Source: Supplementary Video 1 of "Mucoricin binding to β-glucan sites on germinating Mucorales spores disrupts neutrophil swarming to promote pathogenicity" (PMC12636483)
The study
The authors examine how neutrophils respond to spores of Mucorales, the fungi that cause mucormycosis, in mouse lungs and in culture, and which fungal and host factors shape that response.

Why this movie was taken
It is part of the basic description of the encounter in culture. Neutrophils isolated from mouse bone marrow were given live, initially dormant Rhizopus delemar spores and filmed by time-lapse confocal microscopy. No drug or mutant is mentioned for this movie. Labels in the frame give R. delemar in green and nuclei in purple; the dyes are not stated for this movie. After a title card there is a single panel. The printed clock appears to read hours:minutes:seconds and shows 2:20:00 in the last frame; the starting time and frame interval are not known. The scale bar is probably 50 µm, as in the matching figure. White outlines, not part of the fluorescence, are drawn in at least the last frame; the caption does not explain them.

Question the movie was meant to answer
How do the neutrophils behave and distribute themselves over time in the presence of the spores, and does this change?

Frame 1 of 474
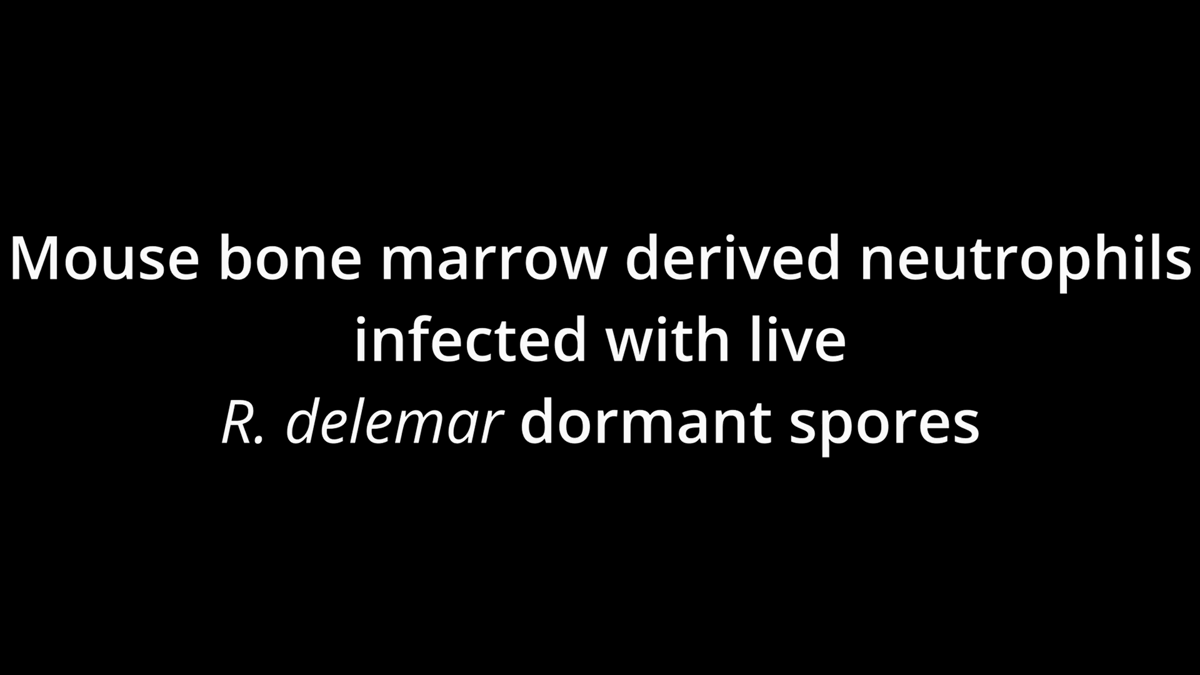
The system pairs mouse neutrophils, short-lived phagocytes with lobed or ring-shaped nuclei, with asexual spores of Rhizopus delemar, a cause of mucormycosis. A dormant spore is metabolically quiet, and its wall hides much of the β-glucan and chitin that immune cells would recognise; given nutrients and warmth, it typically swells over a few hours before putting out a hypha. From other work, neutrophils crawl by actin-driven protrusion, sense complement fragments and other attractants, and take up opsonised particles through complement and Fc receptors. They can kill with oxidants and granule proteins, or release chromatin as traps. Neutrophils that reach a target can also release leukotriene B4, which recruits neighbours and gathers them into a swarm, especially around targets too large or clumped for one cell to engulf.

The experiment asks whether bone marrow neutrophils, with no tissue or other added immune cells around them, stay scattered and handle spores singly or redistribute collectively. The nuclear label will report where cells are and the fungal label where spores are, though neither by itself proves uptake or killing. This opening frame is only a title card, confirming live, dormant spores; it shows no cells, so their starting arrangement and activity remain unknown.

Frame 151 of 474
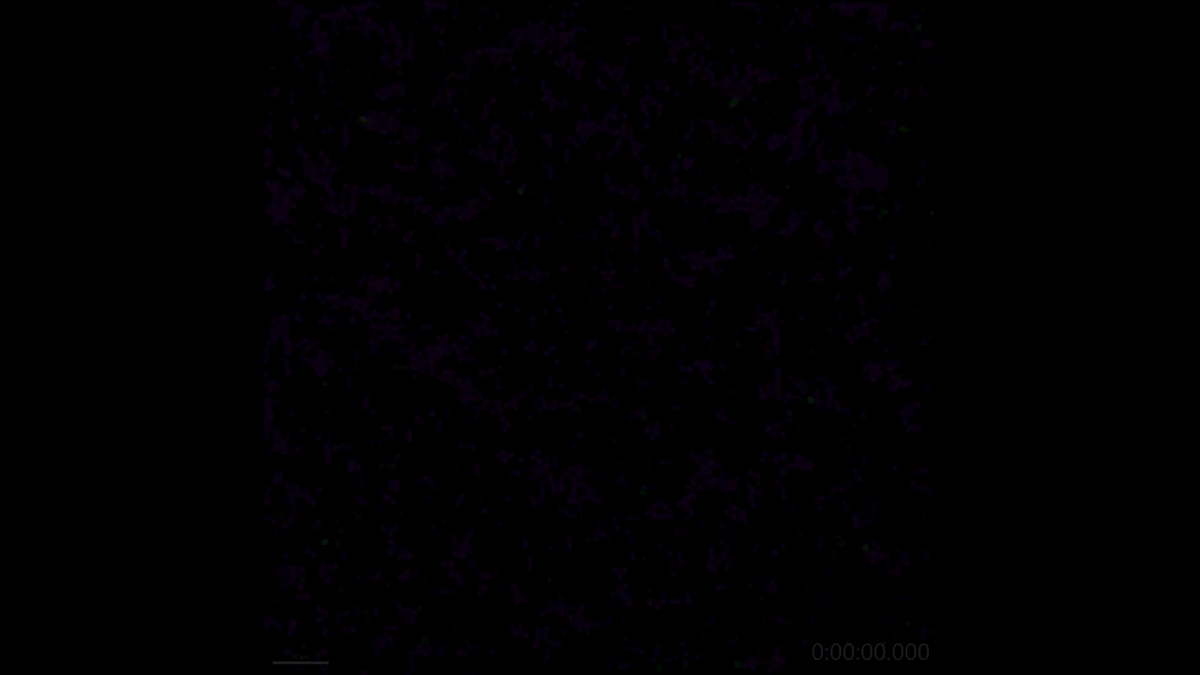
At clock zero the neutrophils are spread across the whole field as single cells and small, loose groups or short chains, with no dominant aggregate. Their nuclei greatly outnumber the spores: well over a thousand neutrophils share a field about 600 µm wide with at least eighty detectable spores, most of them faint. The spores are scattered widely enough that a substantial minority of cells have one within about 20 µm. Many neutrophils could therefore meet a spore directly, while the rest would need a signal relayed by other cells to join a collective response.

The small groups are not evidence of swarming. Many contain no visible spore, and uneven settling or neutrophil adhesion, through β2 integrins for example, could produce them before any fungal sensing. Spores already lie beside nuclei in places, but at this density chance contact is likely, and uptake cannot be judged. The spores appear as compact spots without hyphae, consistent with dormancy. The dimness probably comes from a video fade-in, so it says nothing about labelling or viability. This is the baseline for judging later clustering.

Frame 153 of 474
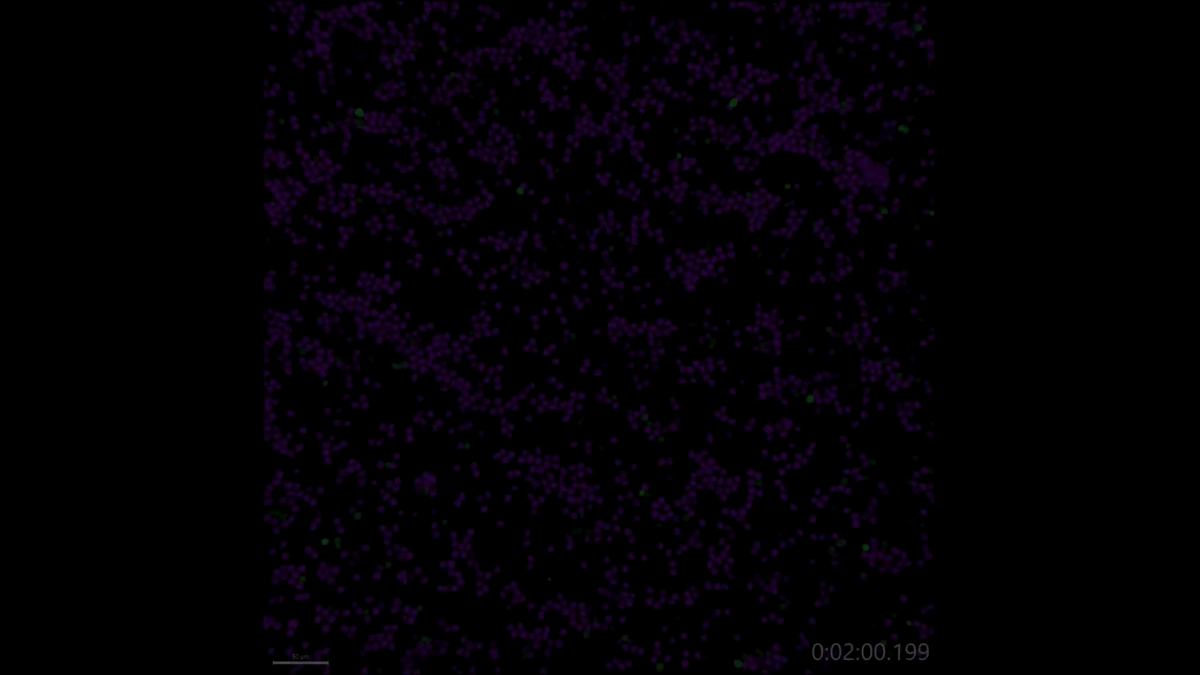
The neutrophils have not redistributed in these first two minutes. The same loose bands, chains and bare areas remain, including the dense patch present at time zero, and the brighter spores stay in place as compact spots with no hyphae. Neutrophils in culture often crawl around 10 µm per minute, so individuals could have moved a cell diameter or two. Such movement cannot be followed reliably here, but no net flow toward any spore is visible.

A lag would be expected: cells must first touch or sense a spore, activate, and release enough leukotriene B4 or similar attractant to reach neighbours. Most cells are probably still adhering and exploring locally, although slow settling or weak spore recognition would look the same. As the video brightens, about 1,800 nuclei and a hundred spores can be made out, so each spore has many potential responders and the lack of gathering is not for want of cells.

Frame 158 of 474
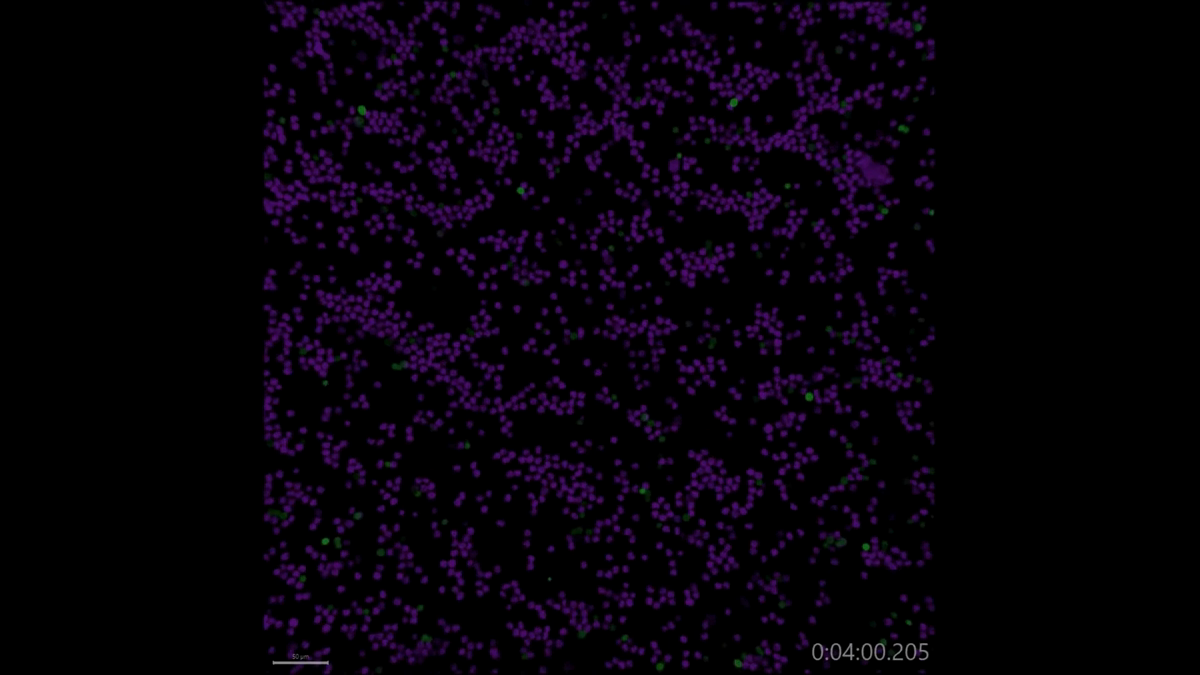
The neutrophils are still in the lag phase. Between two and four minutes their groups, chains and bare areas keep nearly the same outlines, and no spore gathers a ring of nuclei. Cells crawling at 10 µm per minute would have gone about 20 µm, several nuclear widths, and blurred these small groups, so most are probably settling, adhering or probing locally rather than migrating. Slow net movement or back-and-forth crawling could look the same at this sampling.

One bright spore at the edge of a small group shifts by a few micrometres while others stay put. A neighbouring cell may have nudged it, but it could also be loosely attached, and this does not show uptake.

The dense patch now resolves as a diffuse nuclear signal much wider than one nucleus, with no obvious spore inside. It may be DNA from damaged cells or a clump out of focus, and since it was there at time zero, it is not a response seen here. About 120 spores can now be counted, most of them much fainter than the few bright ones, so the bright spores are a small and perhaps unrepresentative sample of the targets.

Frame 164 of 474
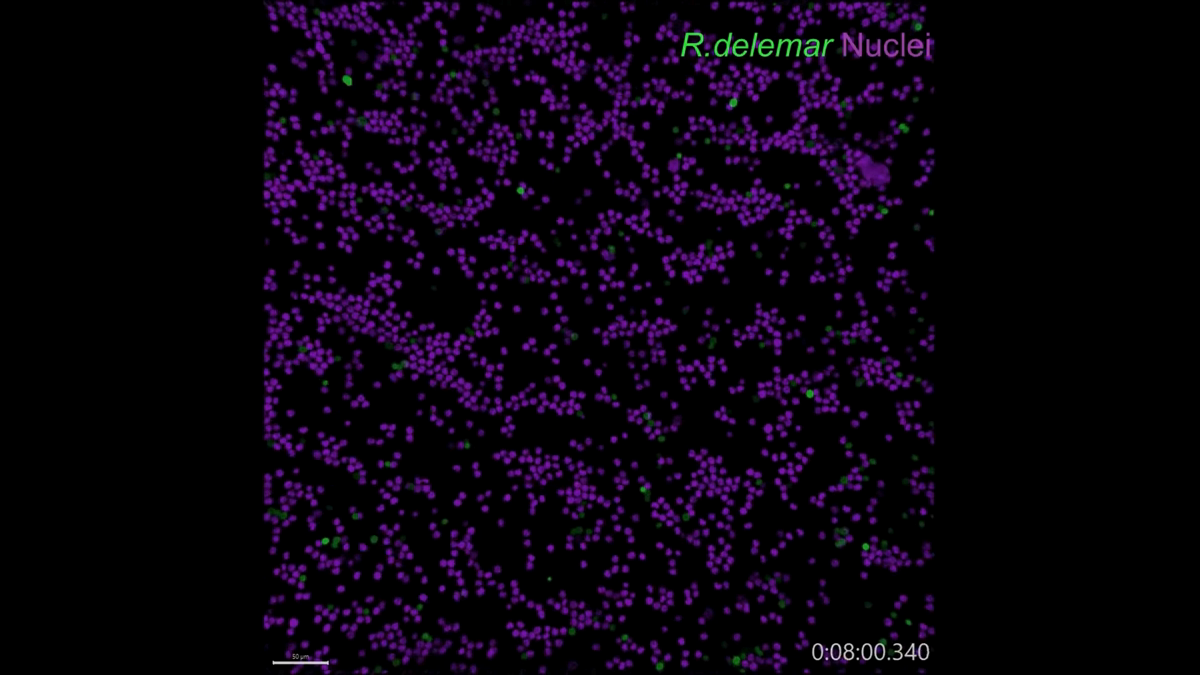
Most neutrophils are still holding their positions between four and eight minutes, but one spore has started to travel. The bright spore beside a small group leaves it and moves about 30 µm in one persistent direction, covering roughly 15 µm in each two-minute step. About 7-8 µm per minute is within the usual range for neutrophil crawling, and other bright spores stay nearly in place, which rules out drift of the whole field. A crawling cell could have ingested it or be dragging it on its surface.

No nucleus is seen travelling with it, however. At six minutes the nearest nucleus is about 15 µm away, farther than expected for a small cell holding the spore, and the nucleus beside it at eight minutes was already there before the spore arrived. A carrier would need its nucleus above or below this plane, so rolling or drift of a loose spore is as good an explanation.

The movement has not recruited neighbours: the same bands and bare areas persist, and no ring of nuclei forms around any spore.

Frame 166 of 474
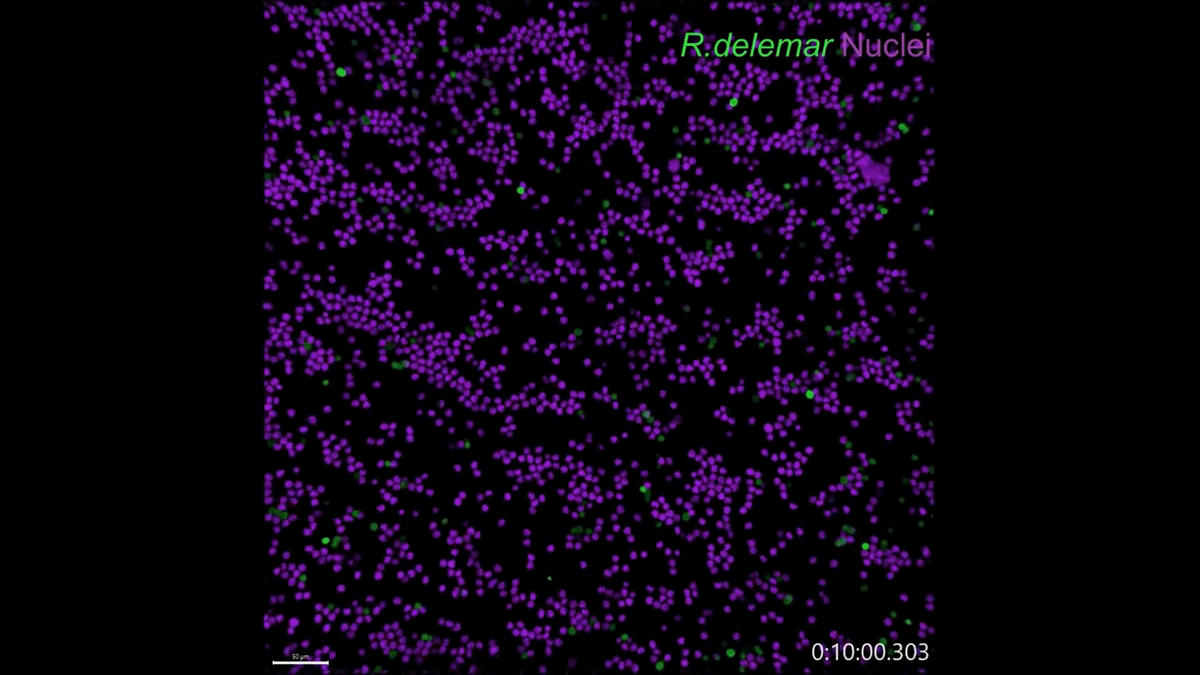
Most neutrophils remain in place at ten minutes, and the travelling spore is not starting a swarm. It moves about 9 µm in these two minutes, against roughly 15 µm in each earlier step, and passes beside a nucleus that was already there. A shorter step would fit a crawling carrier that pauses or turns, or a loose spore briefly hindered by that cell; a path that doubles back between frames would also look short. A comparably bright spore nearby stays fixed beside its few neighbouring nuclei.

Some individual nuclei shift slightly within the existing bands, showing local rearrangement without net flow. The stationary spore gains no ring of nuclei, so a spore lying close to neutrophils has not been enough to recruit others by now. Attractant release may be absent, or still too weak or local to coordinate cells. The spores remain compact, without visible hyphae.

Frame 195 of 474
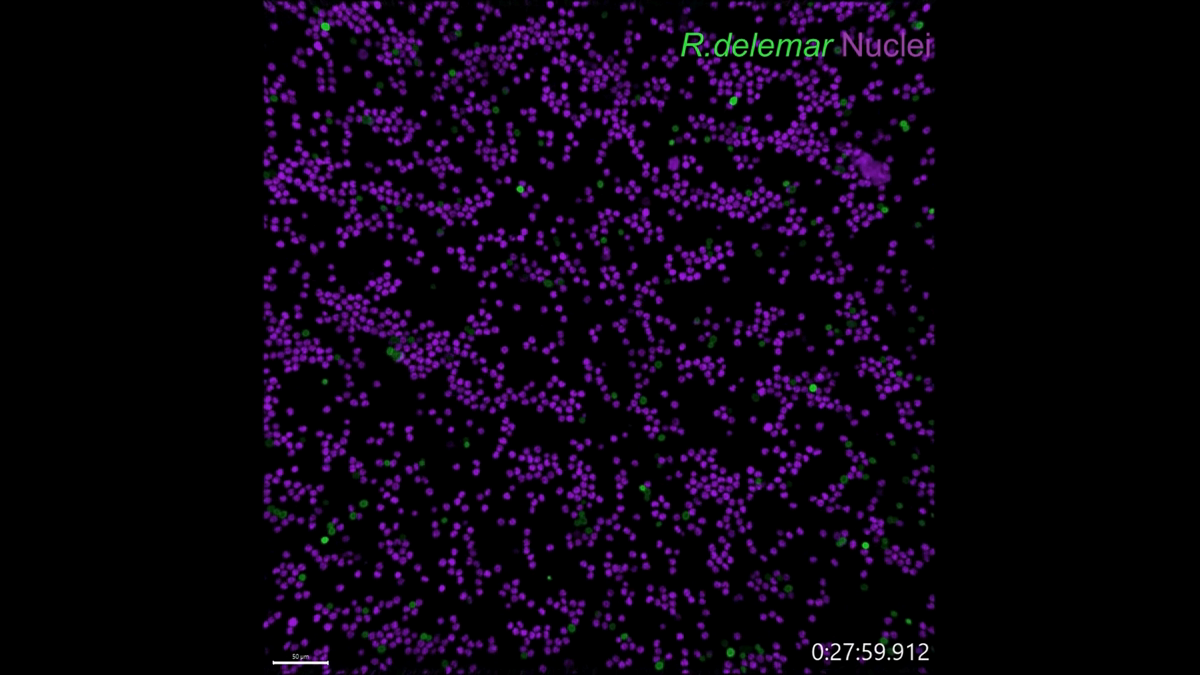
The neutrophils still show no swarm nearly half an hour into the recording: their main bands, chains and bare areas persist, and between successive two-minute images more than four in five nuclei stay within about 2 µm. Touching or lying near a dormant spore is evidently not yet triggering effective recruitment. Attractant release may be too weak, or the spore wall may still hide its recognisable sugars.

The travelling spore moves about 18 µm in two minutes and a similar distance over the next four, before slowing to a near stop at the edge of an existing neutrophil group, which does not visibly grow. It has gone some 70 µm in all, still with no nucleus seen keeping pace. A carrier with its nucleus out of plane may have joined its neighbours there, or a loose spore may have lodged against them.

Another bright spore shifts only about 6 µm among neighbouring nuclei, consistent with local jostling or handling. No hyphae are visible.

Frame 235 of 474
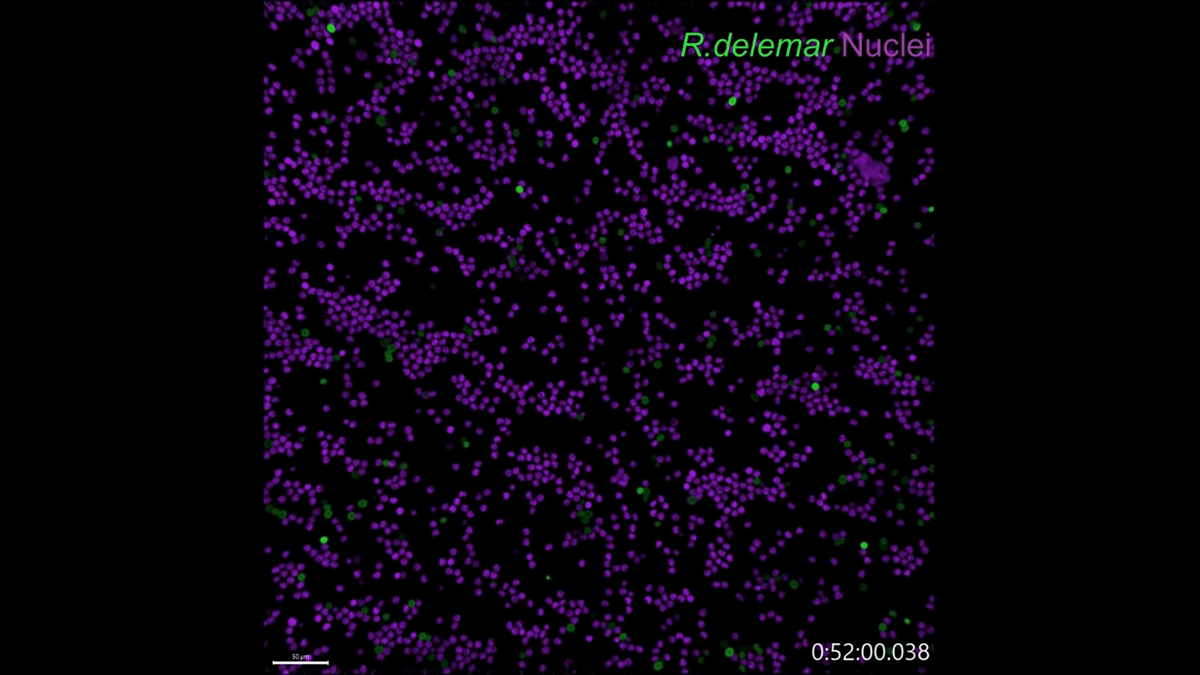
The neutrophils have gone most of an hour without swarming, but they are not inert: between 28 and 52 minutes they rearrange within neighbourhoods rather than converge on spores. One compact group draws out into a more elongated band while nearby chains shift and local gaps change, yet the main bands and bare areas remain recognisable. Short-range crawling and changing cell-cell adhesion would do this without a shared attractant gradient. The bright spores mostly shift only a few micrometres, and the one embedded among many nuclei gains no obvious extra layer of cells.

Two slower changes are beginning. The spores' median diameter has crept up from about 5.6 to 6.0 µm while nuclei have not widened, so some spores are probably leaving dormancy and starting to swell, though the step is small. And about two dozen neutrophil nuclei now stand out at least half as bright again as the rest, where none did before. They stay put, so these may be dying cells with condensed DNA or leakier membranes, although no death marker is present. Neither change has yet altered how neighbours behave. No hyphae are visible.

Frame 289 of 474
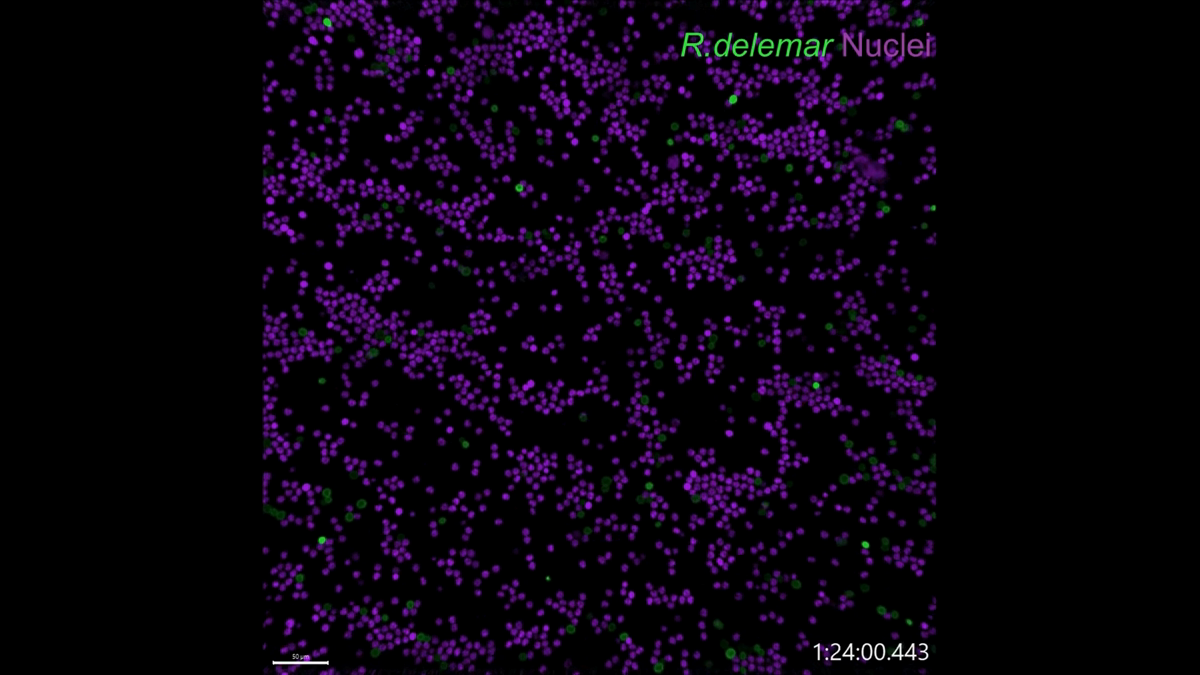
The spores are now clearly swelling while the neutrophils still show no swarm. Between 52 and 84 minutes the median spore diameter rises from about 6.0 to 6.7 µm, and many faint spores open into rings. Individual spores that stay in place show the same growth, and the nuclei do not widen, so focus alone is unlikely to explain it. R. delemar in rich medium swells from about 5 to 13 µm over 4-6 hours before a germ tube emerges (PMC6158513), so these spores are early in germination.

The neutrophils meanwhile make local rearrangements. Loose cells near the embedded bright spore line up into a narrow chain joining its group to a larger one; it takes shape by about 68 minutes and persists. Short-range crawling plus adhesion, probably through β2 integrins, could build it. Cells do not pile up on the spore, and packing across the field hardly changes. The stationary bright nuclei have grown to about sixty.

The diffuse nuclear patch holds until about 76 minutes, then dims while neighbouring nuclei stay bright. Bleaching is thus unlikely, but lifting from the focal plane and dispersal of the DNA cannot be separated. No hyphae are visible.

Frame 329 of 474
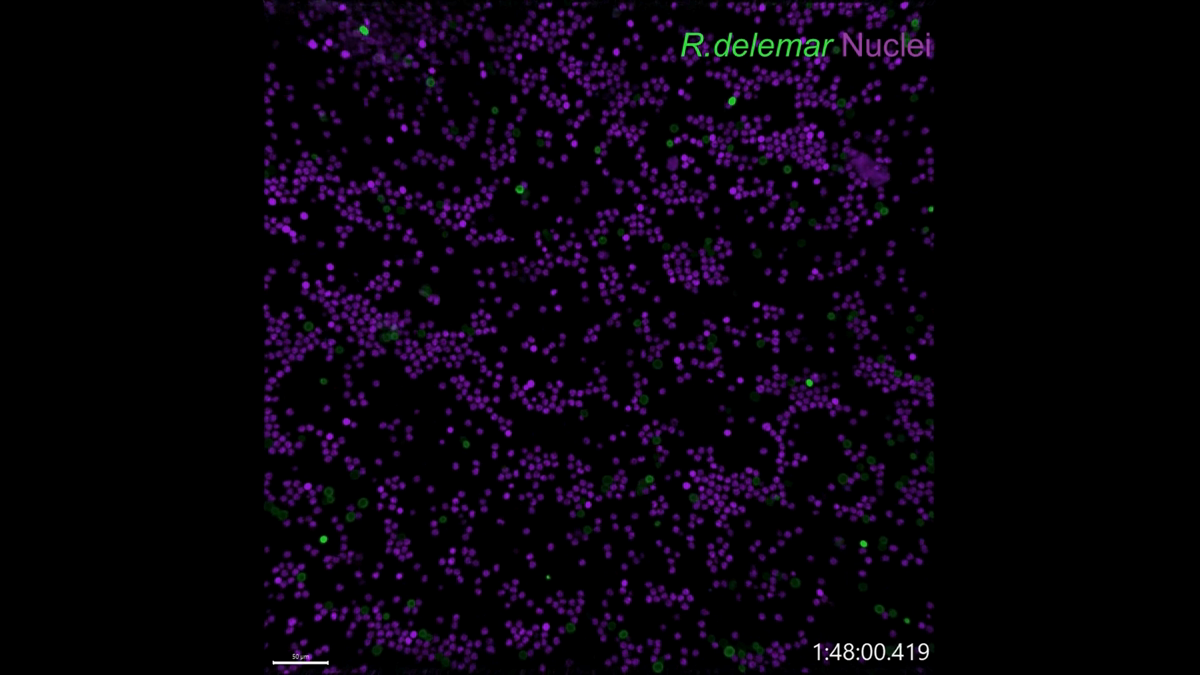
The neutrophils make their first abrupt collective change, and it looks like a swarm forming on faint, swollen spores. Between 98 and 100 minutes packed cells across a patch more than 200 µm wide near one edge break ranks together, their nuclei becoming dimmer and blurred. By 102 minutes nuclei mass over a few faint spores beside what had been a dense group, about 50 µm from the bright spore that travelled early in the recording. That spore had sat still for over an hour; it now moves roughly 35 µm and joins the crowd by 106 minutes, probably carried or pushed by the recruits. It is therefore a better candidate for a passenger than for the trigger.

Nuclei elsewhere stay sharp, so bleaching is unlikely. Cells released from contact, crawling and stacking out of the focal plane would explain the dimming. A leukotriene B4 relay could coordinate such a simultaneous start, though the signal is not seen.

The spores keep swelling, to a median of about 7 µm. In the lung, swollen but not resting Rhizopus spores attract neutrophils, and swollen spores release chemotactic factors in vitro (PMC5715954). The older diffuse patch brightens again, making a focus change likelier than DNA dispersal. No hyphae are visible.

